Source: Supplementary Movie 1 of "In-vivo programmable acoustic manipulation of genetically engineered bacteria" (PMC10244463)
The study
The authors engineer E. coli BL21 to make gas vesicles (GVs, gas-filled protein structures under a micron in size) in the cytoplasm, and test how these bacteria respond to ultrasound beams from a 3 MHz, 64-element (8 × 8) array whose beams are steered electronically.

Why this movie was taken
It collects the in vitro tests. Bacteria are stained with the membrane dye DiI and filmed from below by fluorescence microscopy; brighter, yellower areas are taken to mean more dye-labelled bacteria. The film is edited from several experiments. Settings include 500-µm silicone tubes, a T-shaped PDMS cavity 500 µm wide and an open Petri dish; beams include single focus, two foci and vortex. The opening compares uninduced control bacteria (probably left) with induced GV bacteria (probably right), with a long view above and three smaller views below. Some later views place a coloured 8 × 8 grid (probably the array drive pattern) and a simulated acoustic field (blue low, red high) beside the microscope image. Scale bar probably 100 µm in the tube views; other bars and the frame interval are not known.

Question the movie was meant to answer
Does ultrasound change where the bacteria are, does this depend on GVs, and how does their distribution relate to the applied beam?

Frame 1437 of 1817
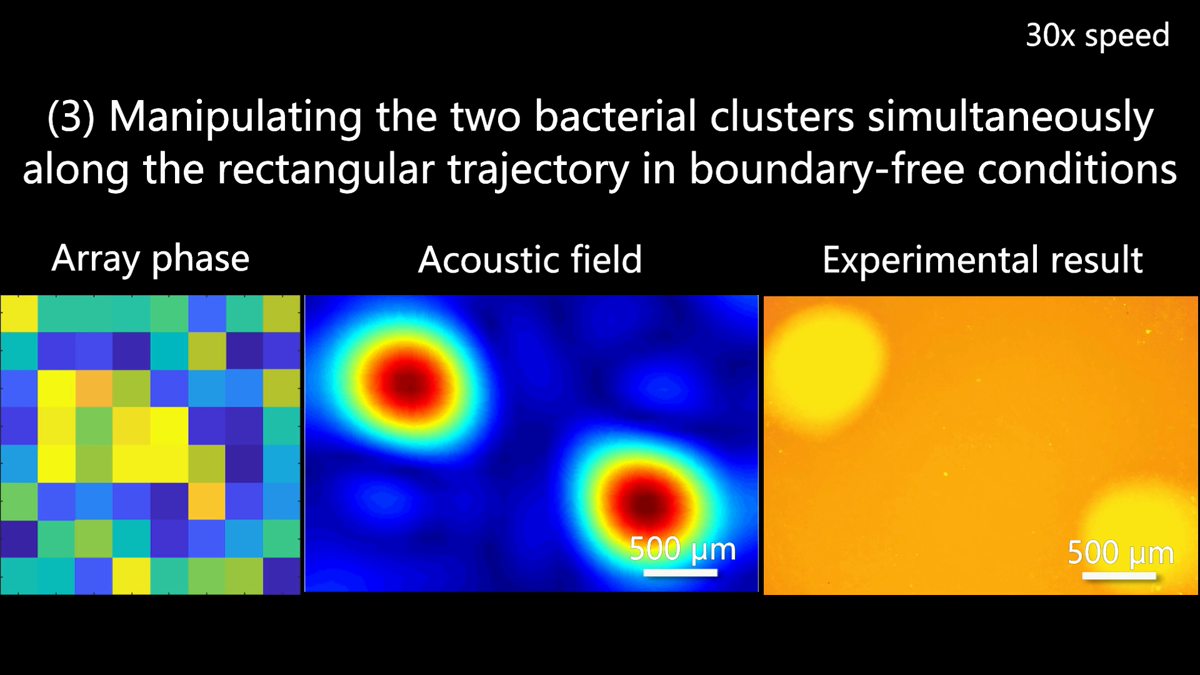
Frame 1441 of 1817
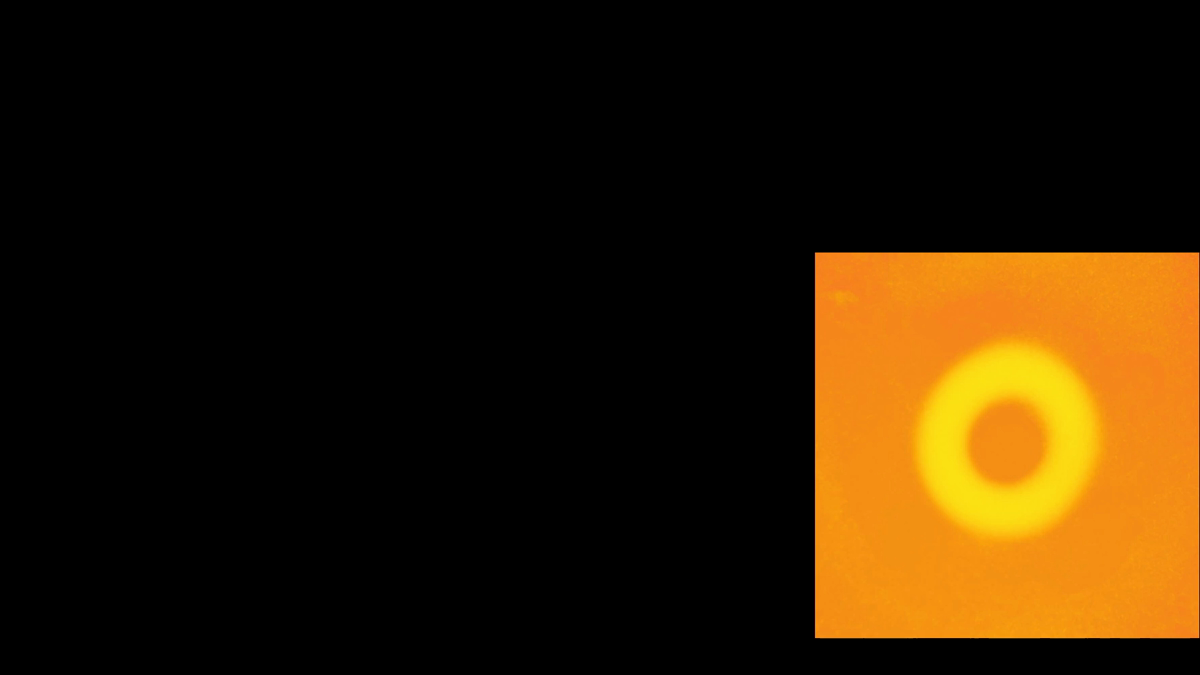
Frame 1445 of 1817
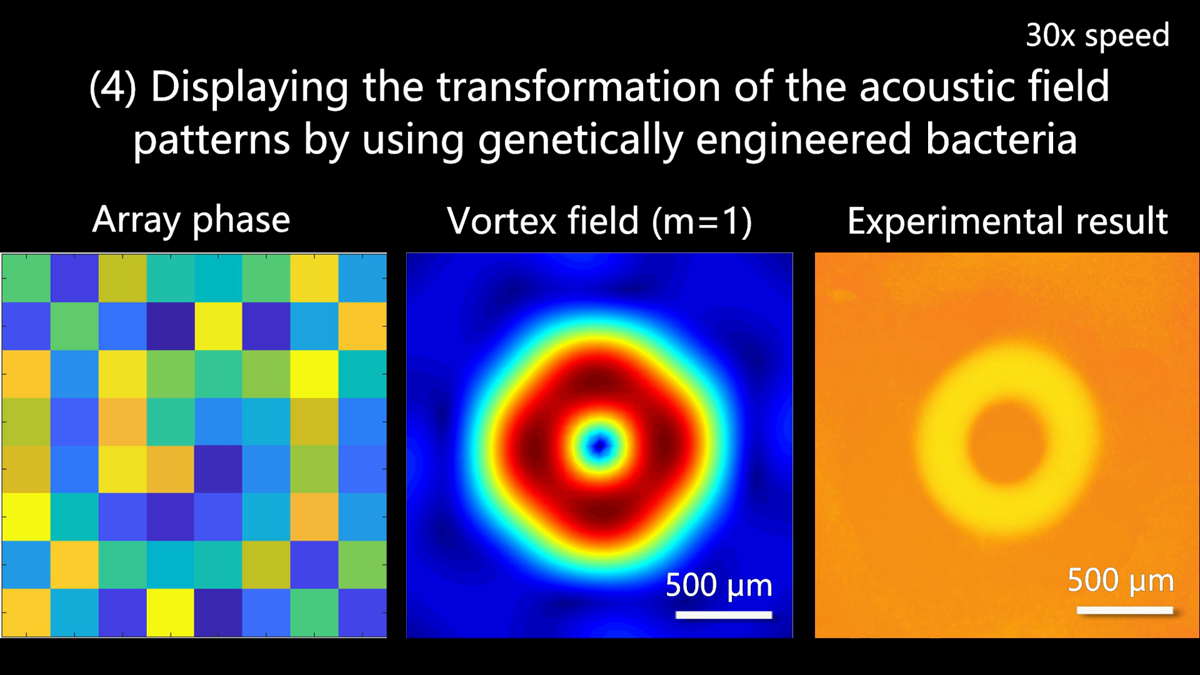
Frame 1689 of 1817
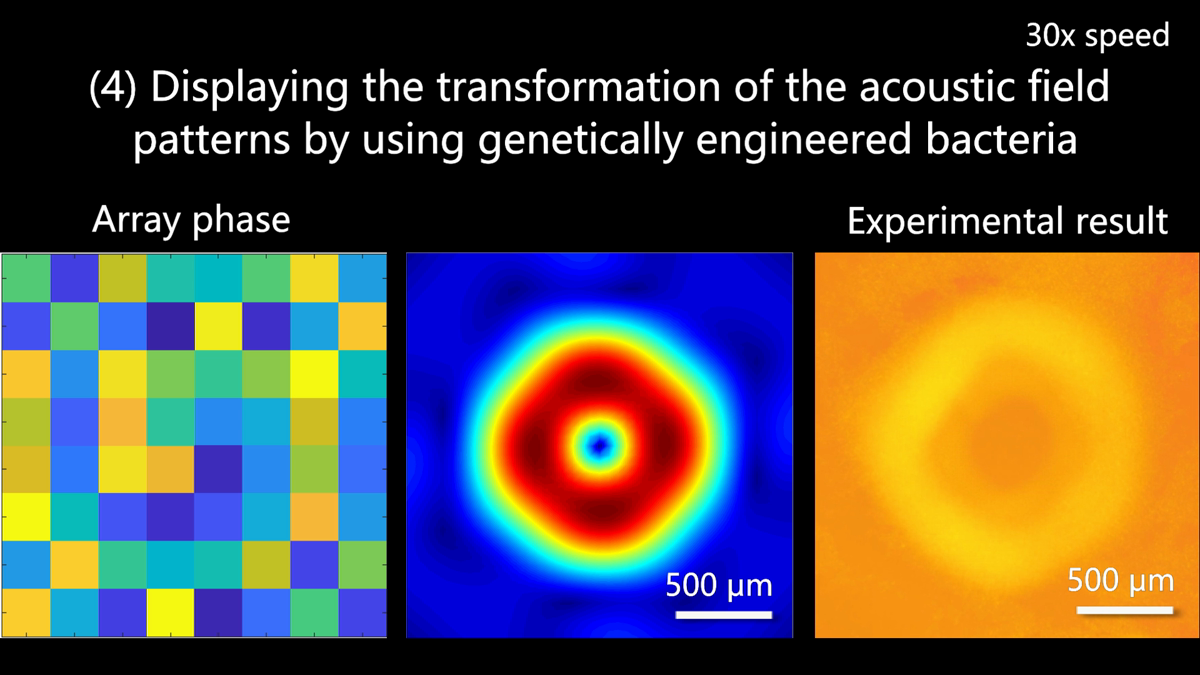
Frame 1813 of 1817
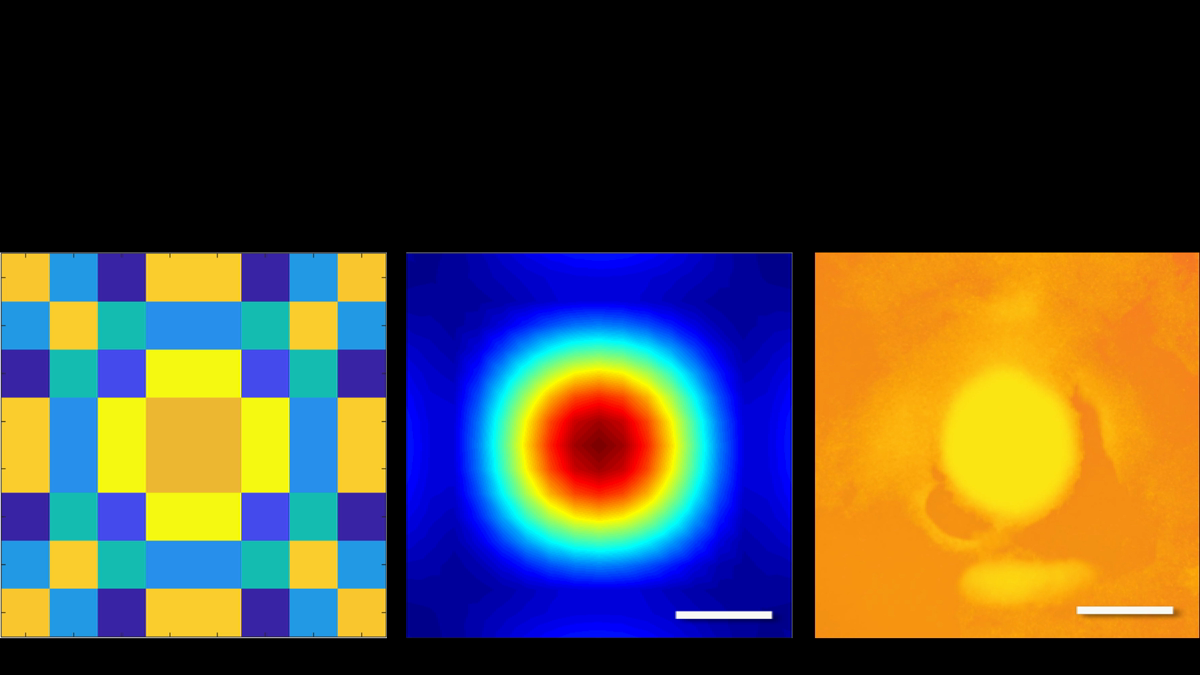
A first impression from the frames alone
The background behaves like a sheet of cells that can tear, not a freely mixed suspension. Seen: sharp-edged dim areas with ragged borders appear outside the ring by about frames 1469-1518. They stay recognisable, with modest changes, through 1567, 1665 and 1714. By 1813 narrow, sharply bounded gaps lie beside the disc. Known: a dilute suspension should blur such edges through flow and diffusion, and gas vesicles make cells buoyant. Inference: many GV cells may have floated or settled into a thin cohesive layer at a surface, which the beam pulls on and tears. Cluster growth would then partly be the gathering of a raft, and adhesion or a surface film would matter more than the notes assume. Local depletion at one depth is an alternative.

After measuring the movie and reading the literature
Sound tears a thin layer of gas-filled bacteria
In one experiment, after the ultrasound beam was changed to a single focus, the thin layer of gas-vesicle bacteria around the bright central clump stretched and split at two places, and the torn edges slid outward, away from the clump.

What cannot be tested here comes first: there is no depth stack, beam-off interval, flow tracer or drive record. So the depth of the layer, the cause of the outward pull and the source of any cohesion are inferences, from one recording with two gaps.

The reader's observation is real. Sharp-edged dim areas surround the vortex ring from frame 1441 and keep changing shape. Early on they lack the fine grain of brighter areas, as if a thin in-focus layer were missing; later this contrast weakens.

The best evidence follows the switch to a focus. The layer stays whole for about 25 s, then opens at the right of the disc (about 1781-1785) and at lower left (about 1797). Outer lips 20-45 um wide move outward and stop. Brightness lost from each gap is roughly regained just outside. The disc regrew only about 18 um in diameter, so a small inward share is possible, but the tracked layer moves away from the trap, contrary to the reader's picture.

Inside about 720 um the layer moves out; beyond about 750 um it moves in. Weak side lobes could do this, and a satellite clump sits 713-726 um from the disc in the A-path test. But the lobe radius differs between the paper's own field panels, and its measured profile shows no lobe.

Is the layer connected? In one sector of four, the right flap, displacement does not depend on radius; in the other three it falls smoothly, as independent cells or simple compression would give. A second test, run for this version, compares speed at the same places over time. In the right flap, 4 of 4 radial bins go from 1.2-1.8 um/s outward, to 1.6-2.6 as the gap opens, to about zero. The displayed drive pattern does not change and neighbouring sectors do not stop. Independent cells in a steady field should not do this. Lower-left also speeds up before its gap, in 3 of 3 bins, but keeps moving afterwards. A locally changing flow, or jamming, could still explain the stop.

I conclude that one flap was mechanically connected (about 0.65) and that true tensile cohesion is about even. Lasting edges alone prove nothing, since non-motile cells diffuse little in six minutes. Two of three dish tests show no gaps.

The paper does not report this; Fig. 3d ends before the gaps and Fig. 2 covers tube trapping. Sound-gathered cell sheets and rupturing cell sheets are known. The next test is to switch the sound off mid-tear, with tracer beads and depth stacks.

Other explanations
1. Independent cells sorted by the field. For: gap and gathering radii roughly fit a field minimum; 3 of 4 sectors show smooth convergence. Against: in the right flap, speed at fixed places goes from about 1.5 to 2+ to 0 in 4 of 4 bins with unchanged displayed drive. About 0.2.
2. Streaming that scours a loose layer, with flow changing as the disc or gap changes. For: outward motion inside about 700 um; authors invoke streaming drag. Against: a flow change would have to stop one sector but not its neighbours. Untested, no tracer. About 0.2.
3. Crowded, non-sticky layer that jams: explains the common stop, less well the sharp opening and speed-up. About 0.15, overlaps with a connected flap.
4. Depletion at one depth in a mixed suspension. Against: 20-45 um lips, deforming patches, brightness matched next to the gap. About 0.03.
5. Fixed marks, drift, splice or freeze. Against: nearby patches move differently, the disc centre stays within 1-2 pixels, and the left gap opens while the right is still. Under 0.02.
6. Reader's raft pulled INTO the trap. Against: tracked material inside about 720 um moves outward. For: the disc regrew by about 18 um in diameter during opening. Inner lip material may have gone in; main motion is outward.

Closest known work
Nearest opened: PMC9124176 (passages): sound-driven flow gathers mammalian cells into a monolayer sheet on a dish bottom that can be moved and folded. Same: sound and a cell sheet on a dish. Differs: mammalian cells, gathering rather than tearing.
PMC10008632 (passages opened): holes in smooth-muscle cell sheets open as viscoelastic fracture, then dewetting. Same: gap with retracting edge. Differs: cell contraction over hours.
PMC10244463 (opened): same movie; trapping and secondary attraction, no layer or tearing.
PMC9946353 (passages opened): GV bacteria patterned by sound; interparticle interactions left for future study.
PMC5856742 (passages opened): E. coli levitated by sound form lasting clusters.
PMC5736630 (abstract only): Pseudomonas forms elastic films at fluid interfaces.
Left as new: a layer of GV bacteria splitting in a steered beam, with one flap moving and stopping as a body.

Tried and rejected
Lasting sharp edges as proof of cohesion: rejected. Non-motile cells with D about 0.4 um2/s (general knowledge) spread only about 17 um in 370 s.
Abrupt stop as a general feature: narrowed to the right flap; median lower-left tracks were still moving at 0.6 um/s at 1813.
Whole-pixel, whole-field velocities gave medians near zero because they mixed inward and outward parts; replaced by sub-pixel tracks by radius.
Satellite distance at 1761-1813 (789-873 um) was not used because the caption may merge with the object; as measured it does not match 713-726 um.
A dark-span measure on the left gap picked up background outside the layer; replaced.
Literature searches on rafts and cracks returned mostly materials papers, so absence in print is weakly tested.

